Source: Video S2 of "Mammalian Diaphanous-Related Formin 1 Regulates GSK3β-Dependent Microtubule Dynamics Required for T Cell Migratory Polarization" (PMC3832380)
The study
The authors compare T cells from mDia1 knockout mice and wild-type mice. mDia1 is a Rho-regulated modulator of the cytoskeleton. They test what it does in T cell shape, adhesion and movement when the integrin LFA-1 on the T cell binds its ligand ICAM-1.

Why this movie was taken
It is the knockout half of a pair; Video S1 shows wild-type cells. Splenic CD4+ T cells were activated with anti-CD3 and anti-CD28 for 2 days, grown in IL-2 for 6 days, then seeded on a dish coated with ICAM-1-Fc (3 µg/ml) at 37°C in buffer with 5 mM Mg2+ and 1 mM EGTA. Single panel, differential interference contrast (DIC), greyscale, with no fluorescent marker. Images were apparently taken every 15 s (the methods are inconsistent about the unit); 1 s of video is 2.5 min of real time. No clock or scale bar is visible in the first and last frames. The black side bands and horizontal lines in some frames look like video-format artefacts.

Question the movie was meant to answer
What shapes do T cells lacking mDia1 take on ICAM-1, and how, if at all, do they move over time?

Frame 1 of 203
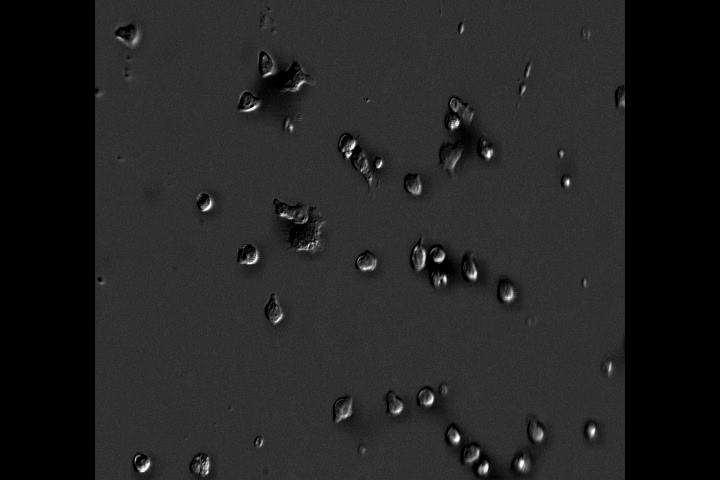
These are activated CD4+ T cells lacking mDia1, resting on ICAM-1, the ligand for their integrin LFA-1. Mg2+ with EGTA, which removes Ca2+, favours LFA-1's active form, so the cells need little inside-out signalling to bind. In normal activated T cells, engaged LFA-1 anchors the actin network: Arp2/3-branched actin pushes a flat front forward, while Rho-driven myosin contraction pulls in the rear, or uropod. mDia1, switched on by Rho, builds unbranched actin filaments and can also help stabilise microtubules. The movie asks whether cells can still spread, polarise and crawl without it.

At the start, the population is mixed and mostly weakly polarised. Many cells remain compact, round or oval, their bright-and-shadowed DIC relief suggesting thick bodies with little spreading. Others have begun to break symmetry, drawing one end into a short point, perhaps a tail or an early protrusion. A few have flattened into broad, ragged, granular sheets, and one in the central pair is stretched into a long, tapering body, so some cells can evidently spread or elongate without mDia1. The broadest could instead be contaminating adherent cells or dying T cells. One frame cannot show which cells are firmly attached or moving, nor, without wild type, which shapes are due to the knockout.

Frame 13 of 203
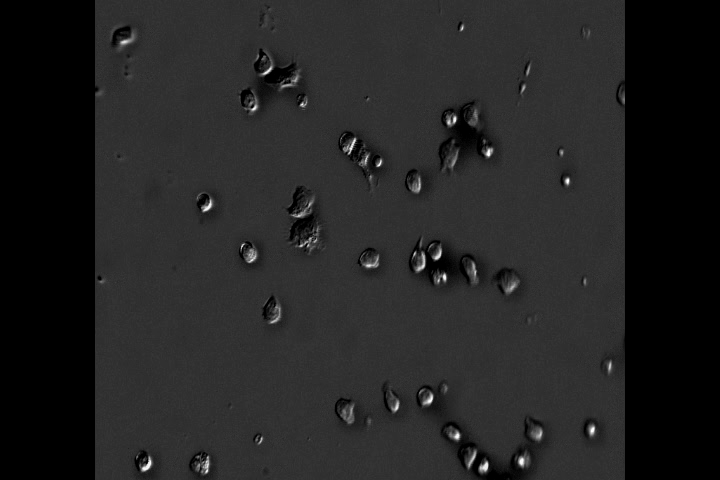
Over about a minute (2.5 min per second of video makes each frame roughly 5–6 s), the knockout cells remodel their edges actively but travel little. In the central spread pair, the upper cell pulls in its long pointed end and gathers into a broad, fan-like body, while its larger neighbour pushes out part of its thin margin and then withdraws it. That makes dead cells an unlikely explanation for these two. Near the end of the central chain, a compact oval cell flattens early into a wide fan and stays spread. So protrusion, probably driven by Arp2/3-branched actin, and retraction, probably by myosin, both still work without mDia1.

Few of these changes become sustained crawling yet. Most cells shift by less than a body length, and a nearby cell keeps its long point almost in place, perhaps a tail that remains attached. Normal human T cells on ICAM-1 can crawl about 15 µm per minute (PMC2994845), so front extension and rear release may be poorly coordinated here, but the interval is very short and wild type is needed for comparison.

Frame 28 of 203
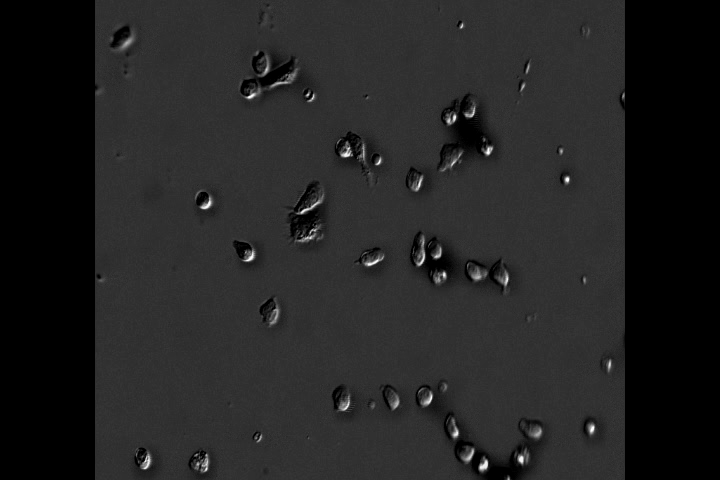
The knockout cells can polarise, but they still turn most of that shape change into less than a body length of travel over about 75–90 s. Late in the interval, the upper cell of the central spread pair narrows from a fan into a smooth, elongated body, leaving fine threads that are probably retraction fibres still held by LFA-1. A rounder cell below it puts out a new point, and another elongates with a short tail. The long cell in the top group stretches out until it touches its lower neighbour. The fan-shaped cell at the end of the chain narrows to a spindle and touches its neighbour, so its spreading was temporary.

One cell makes me revise my earlier guess of an attached tail: in the central triplet, the long point thickens into a lobe as cytoplasm fills it and the body starts to follow, so it acts as a leading protrusion. By contrast, the granular cell in the upper cluster moves its body alongside its round partner while its thin tail tip stays put. This suggests slow rear detachment, perhaps from weak Rho-dependent contraction or strong Mg2+-favoured adhesion. The EGTA could add to it, because calpain 2 needs external Ca2+ to dismantle rear LFA-1 adhesions in human T cells (PMC2994845).

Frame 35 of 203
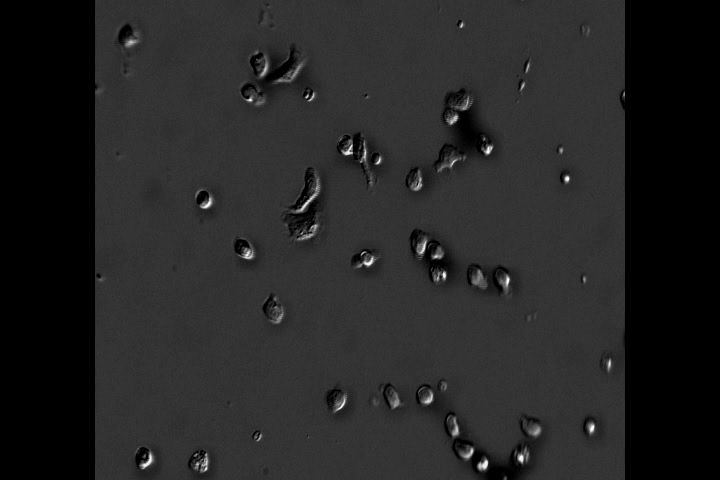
Contraction and protrusion both continue in these cells over roughly 40 s, but often in the same cell without a lasting front. The upper cell of the central spread pair stretches into a long, curved body: its free end advances while its narrow end and fine threads stay at its neighbour. Extension is therefore outrunning rear release, as in the granular cell, whose body thins while its tail tip still holds. This probably reflects persistent LFA-1 adhesion, with contraction too weak or poorly placed to break it.

Other cells reverse their polarity. The elongated cell below them draws up into a small, thick centre with a lobe at either side, so strong contraction is still possible without mDia1. A ragged cell near the upper-right group sends out several projections at once, suggesting competing fronts.

The triplet cell does better: its body flows about a third of a body length into the lobe and its old back end follows, so the slender point really did become the front.

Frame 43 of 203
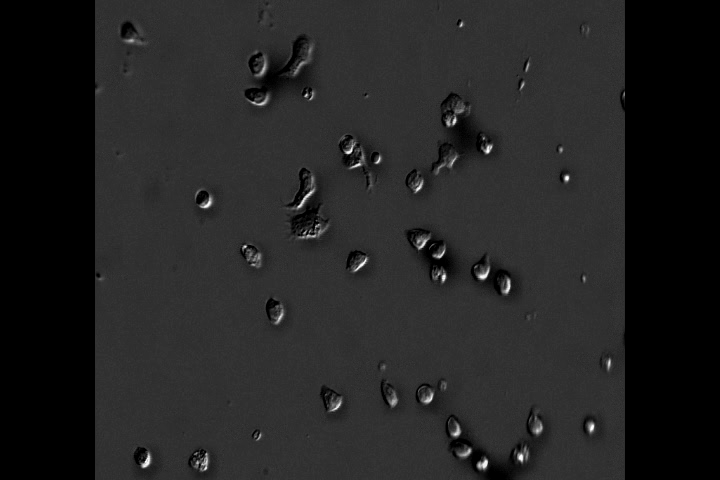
The knockout cells are resolving some competing protrusions into one axis, yet over about 40–50 s the new polarity usually yields little travel. The ragged cell near the upper-right group withdraws its side projections and draws out one forked extension, while the two-lobed cell merges its lobes into a bean, then spreads into a wedge. Several oval cells grow a single point, though the cell at the end of the chain rounds up. Breaking symmetry therefore does not require mDia1; keeping a front may be harder. The clearest exception is the long cell in the top group, which draws away from its lower neighbour and shifts by about two-thirds of a body length behind its far end.

In the central spread pair, the upper cell stops extending and its narrow end pulls slightly away from its neighbour, still trailing threads. Rear release is thus slow rather than absent, tempering my last note. The neighbour pushes out a thin side flap, and its margin becomes spiky, probably with retraction fibres left at LFA-1 adhesions. The granular cell bunches its body beside its round partner, but its tail tip still holds: contraction moves the body without freeing the tail.

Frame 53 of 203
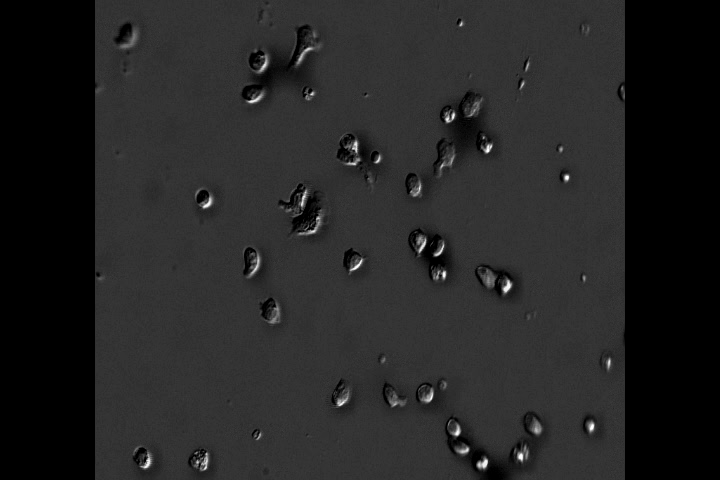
The granular cell stretches its tail to a beaded thread without freeing the tip. Over about 50–60 s its neck thins while the body stays bunched beside its round partner, and by the end a row of faint beads links the body to the patch where the tip is held. LFA-1 bonds there probably still resist the pull. This supports slow rear detachment, and pulling force is evidently not absent.

Knockout cells can also move off: the broad cell in the upper-right group slides away from its stationary round partner by most of a body length, mainly early on. The long cell in the top group widens its far end into a fan over a narrow rear, a clearly polarised shape, and advances by most of a body length.

Polarity elsewhere remains unstable. In the central spread pair, the upper cell shortens and branches sideways, while its neighbour draws in spikes, then late on spreads a flap alongside it. One lower spindle sprouts a late side lobe.

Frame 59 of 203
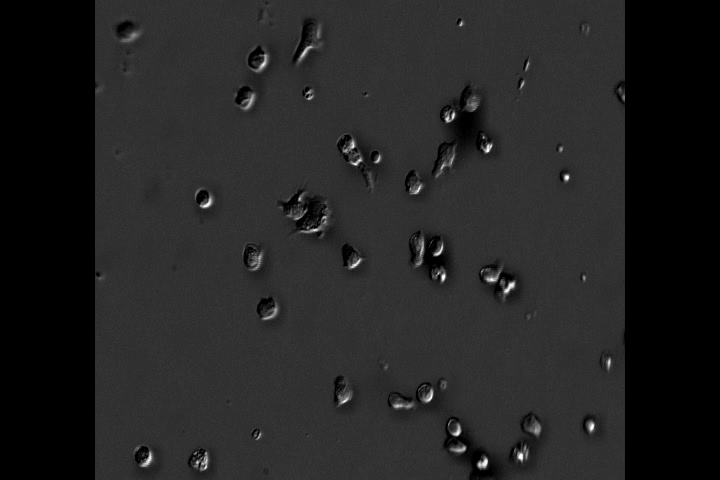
The granular cell refills its tether: its beaded neck thickens over about half a minute as the body narrows. Cytoplasm is probably moving back into the thread. The tail is still adherent, so this cell supports slow rear release.

Polarity continues to switch without mDia1. The lower spindle gradually draws in its old point and realigns along its side lobe, so the newer protrusion wins. In the central triplet, the cell that had flowed into its long point now reverses: its opposite, pointed end widens into a lobe and the body follows by about a third of a body length. The upper cell of the spread pair pulls in its long end and gathers against its neighbour, leaving fine spikes, probably retraction fibres.

The long cell in the top group is more coordinated: its broad end advances a fraction of a body length and its narrow rear follows. Front and rear can therefore be coupled without mDia1, at least briefly.

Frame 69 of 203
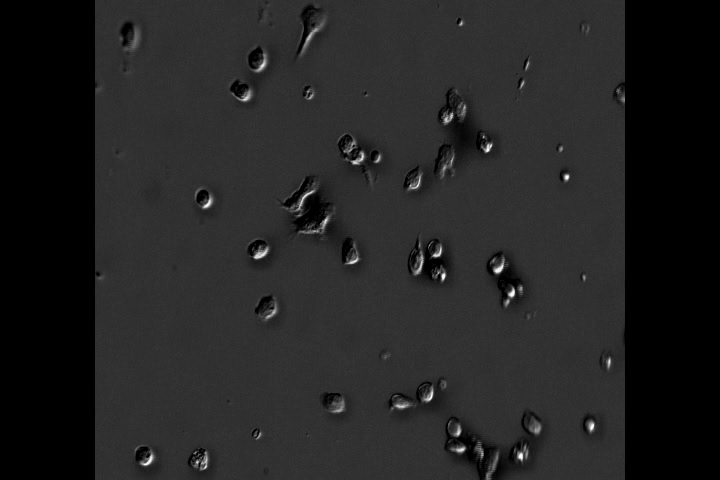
Knockout cells can direct their protrusions well enough to move, but over about 50–60 s their direction and rear release remain unreliable. The broad cell in the upper-right group reaches back toward its round partner, then slides its body against it, undoing its earlier departure. Motility is present, then, but not persistent here.

In the long cell of the top group, the rounded front keeps advancing while the rear tip barely follows and stretches into a slender tail. That weakens the coordination I described last time. In the central triplet, the reversing cell moves about half a body length further toward its new lobe and draws its other, blunt end into a fine point, probably another attached rear.

The granular cell's neck thins again with the tip still in place, so cytoplasm seems to drain from and refill a tether held by LFA-1. The upper cell of the spread pair re-extends late along a new diagonal axis, and the ragged cell's single point becomes a forked end. An elongated cell appears at the edge of the view below the lower-right cluster. Without wild type, these defects cannot yet be assigned to mDia1 loss.

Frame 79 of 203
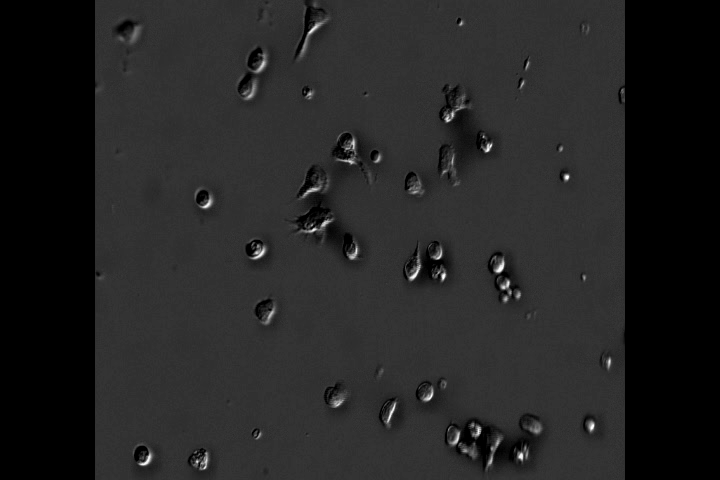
The knockout cells can release attachments and travel when contraction lines up with a new protrusion. In the lower pair, the pointed cell sends out a lobe at an angle, bends around it, then pulls its old end away from its round partner. It settles as a crescent most of a body length away, with nearly all of this in the first half of an interval of about 50–60 s. This is movement by changing polarity, not by keeping one front. In the lower-right cluster, the elongated cell from beyond the view moves in among the round cells.

In the central spread pair, the lower cell gathers its broad sheet into a compact body, leaving long spikes that are probably retraction fibres held by LFA-1. The upper cell becomes a rounded head with a tapered tail, and the two separate late. Strong contraction therefore persists without mDia1.

Rear behaviour is mixed. In the central triplet, the fine tail follows its body by a small step, so it is not firmly fixed as I suggested. The granular cell spreads beside its partner while its tail tip still holds.

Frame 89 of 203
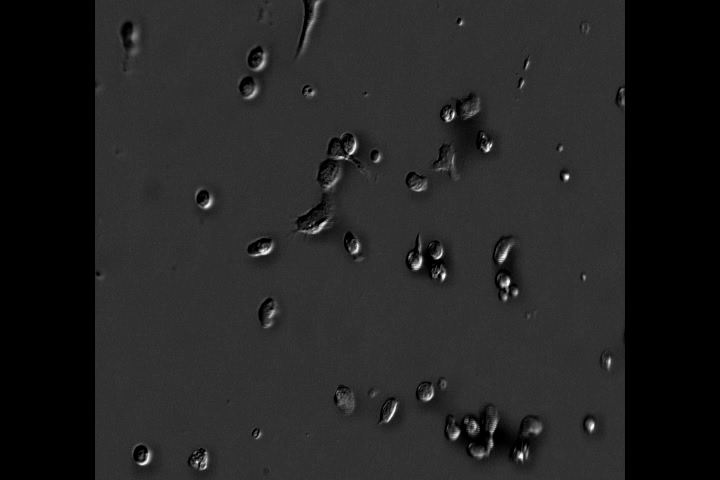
Several compact knockout cells polarise over about 50–60 s, and rear release succeeds in some cells while failing in others. The upper cell of the spread pair frees its tapered tail early, then shifts by less than a body length to touch the granular cell. Its lower neighbour draws in most spikes and late on extends a thin flap toward it. The broad upper-right cell again slides off its round partner, another reversal. In the lower-right cluster, the elongated cell slips past its round neighbours by nearly a body length, still narrow and stretched. By contrast, the long top cell runs its front out of view while its tail tip barely moves, further evidence of uncoupling.

The cell above the small round cells extends one curved protrusion and keeps it, but its other end hardly moves. In the central triplet, the body rounds and draws back toward its point, whose tip does not retreat. That fits contraction against a held adhesion, or a reversal of polarity, so calling the point a trailing rear is now uncertain.

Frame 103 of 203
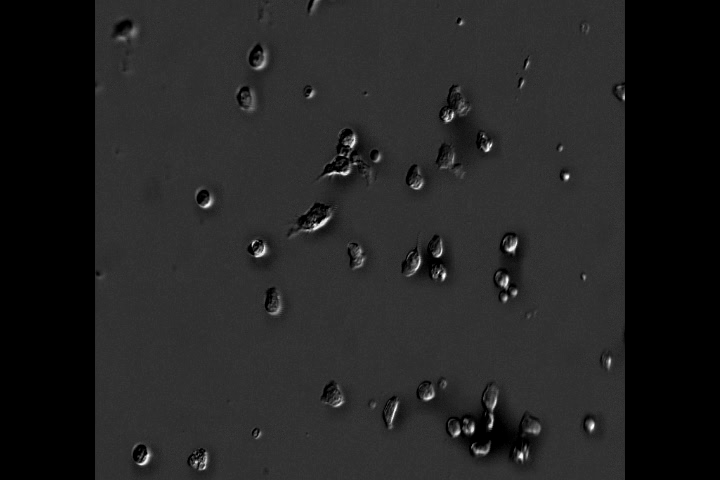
Rear release now succeeds in the long top cell: over about 70–85 s its tail steadily follows the front until almost all of it leaves the view. My last note's evidence of uncoupling there therefore captured a delay, not a failure. Contraction without mDia1 can free a stretched tail, even if late. In the lower-right cluster, the elongated cell works its front clear of its round neighbours, advancing about a body length with a smaller body strung behind it, a second case of coupled front and rear.

The triplet cell shows the opposite. Its body first fills out along its point, then shifts away late on, drawing the point into a fine thread whose tip stays put. That favours an LFA-1-held rear again.

In the spread pair, the flap-bearing lower cell narrows to a spindle with a long tail. The upper cell flattens against the granular cell and draws out a point on the far side; their overlap hides which cell owns what.

Polarity remains short-lived: the curved cell releases its lower end, then absorbs its protrusion and rounds up, while the broad upper-right cell slides back over its round partner.

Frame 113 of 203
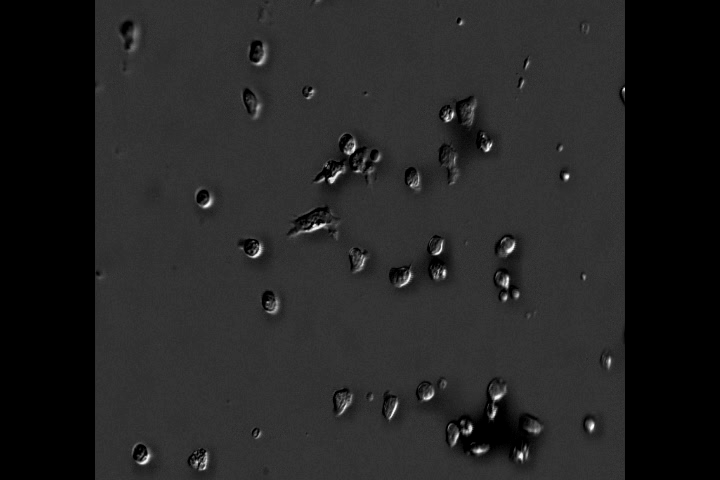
Rear release, though late, now succeeds in the triplet cell: over about a minute its body shifts by less than a body length while the long thread steadily shortens to a stub that follows it. I called this rear LFA-1-held last time; the hold was temporary, as in the long top cell. Turnover of LFA-1 bonds under myosin tension probably frees it.

In the upper cluster, the granular cell and the spread pair's upper cell separate. The granular body moves off its round partner toward its own persistent tip and fills the gap, so this "tail" may act as an anchor for reversal rather than only a stuck rear. The other cell shortens into a knobbly, pointed body, consistent with strong contraction.

The pair's lower cell keeps its tail in place and, from midway, spreads spikes and a small flap at the opposite end: stretching, not crawling. The broad upper-right cell again slides clear of its round partner, more oscillation than persistent migration.

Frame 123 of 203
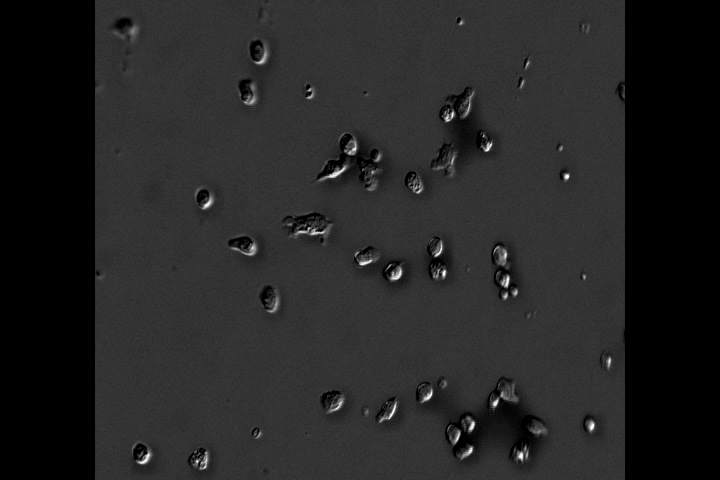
The granular cell finally resolves its long tug-of-war by reversing: over about a minute its body drains along the neck into the formerly fixed tip, spreading there and leaving its round partner. This strengthens my idea that the held end, probably LFA-1-bound, can serve as an anchor and a new site of spreading, rather than only a stuck rear.

The triplet cell completes its release: it absorbs the stub in the first half of the interval and moves on by about half a body length, then starts a small new point on the same side late. The spread pair's lower cell broadens its narrow tail into a ruffled lobe while its opposite side withdraws to spikes.

Spreading also remains possible: the leading cell of the pair that left the lower-right cluster flattens into an angular sheet, mainly from midway, with its smaller companion still joined behind. The curved cell, however, elongates toward its lower neighbour with little travel, and the broad upper-right cell reaches back over its round partner. Without mDia1, protrusion and contraction persist, but the front still switches often.

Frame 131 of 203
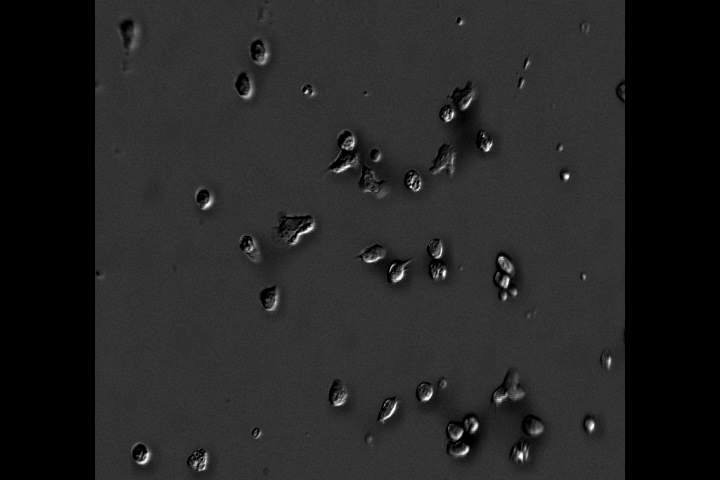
Two knockout cells complete a switch of front and rear over about 40–50 s, so their poles look interchangeable rather than fixed. The spread pair's lower cell turns its former tail into a broad, thin-edged front, withdraws spikes from the opposite end and thickens there, shifting by a fraction of a body length. The granular cell fans out a thin flap beyond its old tip and now trails a narrow neck toward its former round partner, supporting the anchor-to-front reading.

Contraction also frees ends: the spread pair's upper cell shortens its long point and gathers against the round cell. Yet the triplet cell lengthens its new point into a spike and its compact neighbour grows another, the two pointing away from each other, with almost no travel by either body. Arp2/3-driven protrusion and myosin contraction are thus probably intact without mDia1, while whatever stabilises one front may be weakened; wild type must test that.

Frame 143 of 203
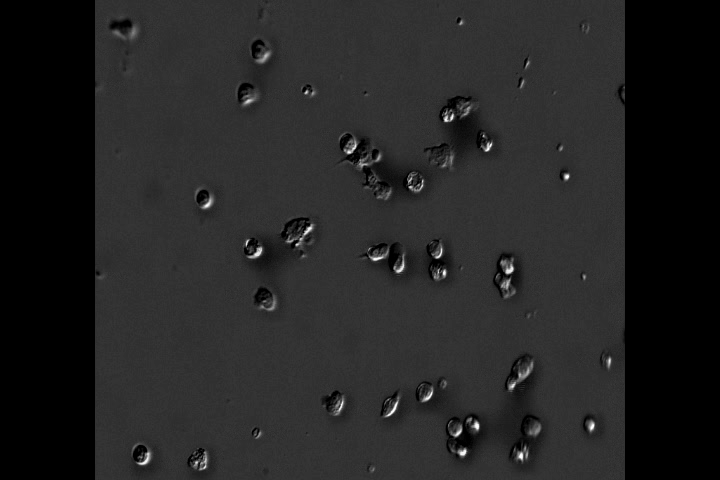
Several knockout cells again lose a newly made front within about a minute, so a broad protrusion does not by itself secure lasting polarity. The spread pair's lower cell draws its thin-edged front into a compact oval body, then late on pushes a ragged flap from another side. The granular cell likewise gathers its fan into a rounded lobe while thicker cytoplasm appears along its neck, limiting the front-making success I described last time.

The triplet cell withdraws its spike first, then pushes a lobe from another side to touch its compact neighbour, so that spike was not a committed front; the neighbour keeps its own. The spread pair's upper cell shifts its body toward the small round cell, probably by spreading an Arp2/3-driven flap there, but keeps a fine tail behind. The broad upper-right cell returns to its round partner, while the ragged cell below it flattens into a thin sheet.

One pair does gain ground: the cells that left the lower-right cluster draw in their angular sheet and move off together by about a body length, the smaller one behind. Persistent travel is therefore possible without mDia1, though most fronts here soon alternate with contraction.

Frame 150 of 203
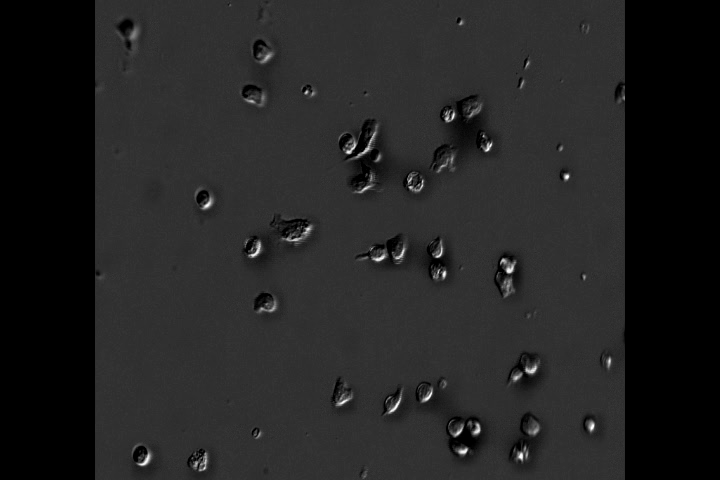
The knockout cells again relocate protrusion faster than they travel, this time over about 35–40 s. The spread pair's upper cell stops spreading toward the small round cell and, mostly early, extends the opposite way past its larger round partner. It becomes long and smooth-edged while its fine tail tip stays put, so LFA-1 adhesion probably still holds that rear. The pair's lower cell withdraws the ragged flap I described last time, then pushes a thin, forked one from another side, probably by local Arp2/3-driven actin growth.

The granular cell draws its rounded lobe back toward the former neck and gathers into a compact, ruffled body, so its anchor-to-front switch has not lasted. The broad upper-right cell slides off its round partner once more. A lower compact cell becomes a pointed wedge, mainly late, with a small shift. Polarisation therefore remains frequent without mDia1, but short-lived.

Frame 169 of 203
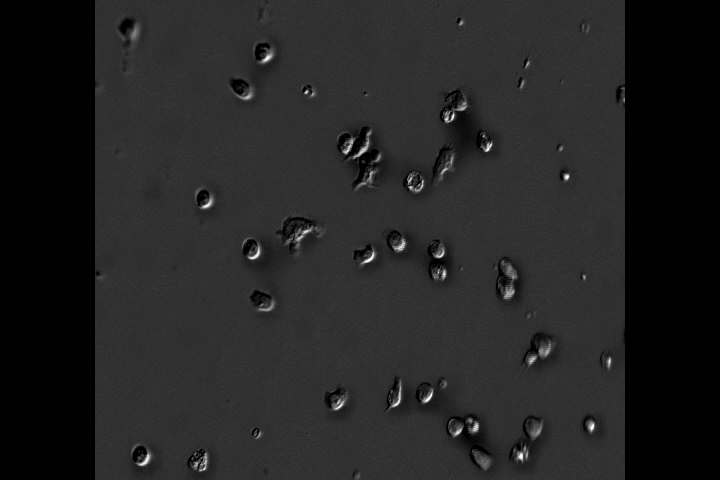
Several knockout cells now travel about a body length, while others keep moving the site of protrusion without gaining ground, all over about 95–115 s. In the lower-right trio, the lowest cell elongates and leaves its two round partners, mainly in the second half. The joined pair that left this cluster earlier advances together by a little more than a body length in the direction it was already heading, the smaller cell trailing a fine thread, probably a retraction fibre. Front and rear can therefore cooperate without mDia1, and for several minutes.

The spread pair's lower cell does the opposite: its thin flap fans out, narrows into a single projection, collapses, then is replaced by flaps on other sides, while the body barely shifts. Arp2/3-driven protrusion is probably plentiful but not held in one place. The pair's upper cell draws back its extended free end toward its still-held tail, undoing that advance. In the row below, the triplet cell's compact neighbour fills its slender spike with cytoplasm, shifts toward it and separates from that cell, another case of a slender process guiding movement.

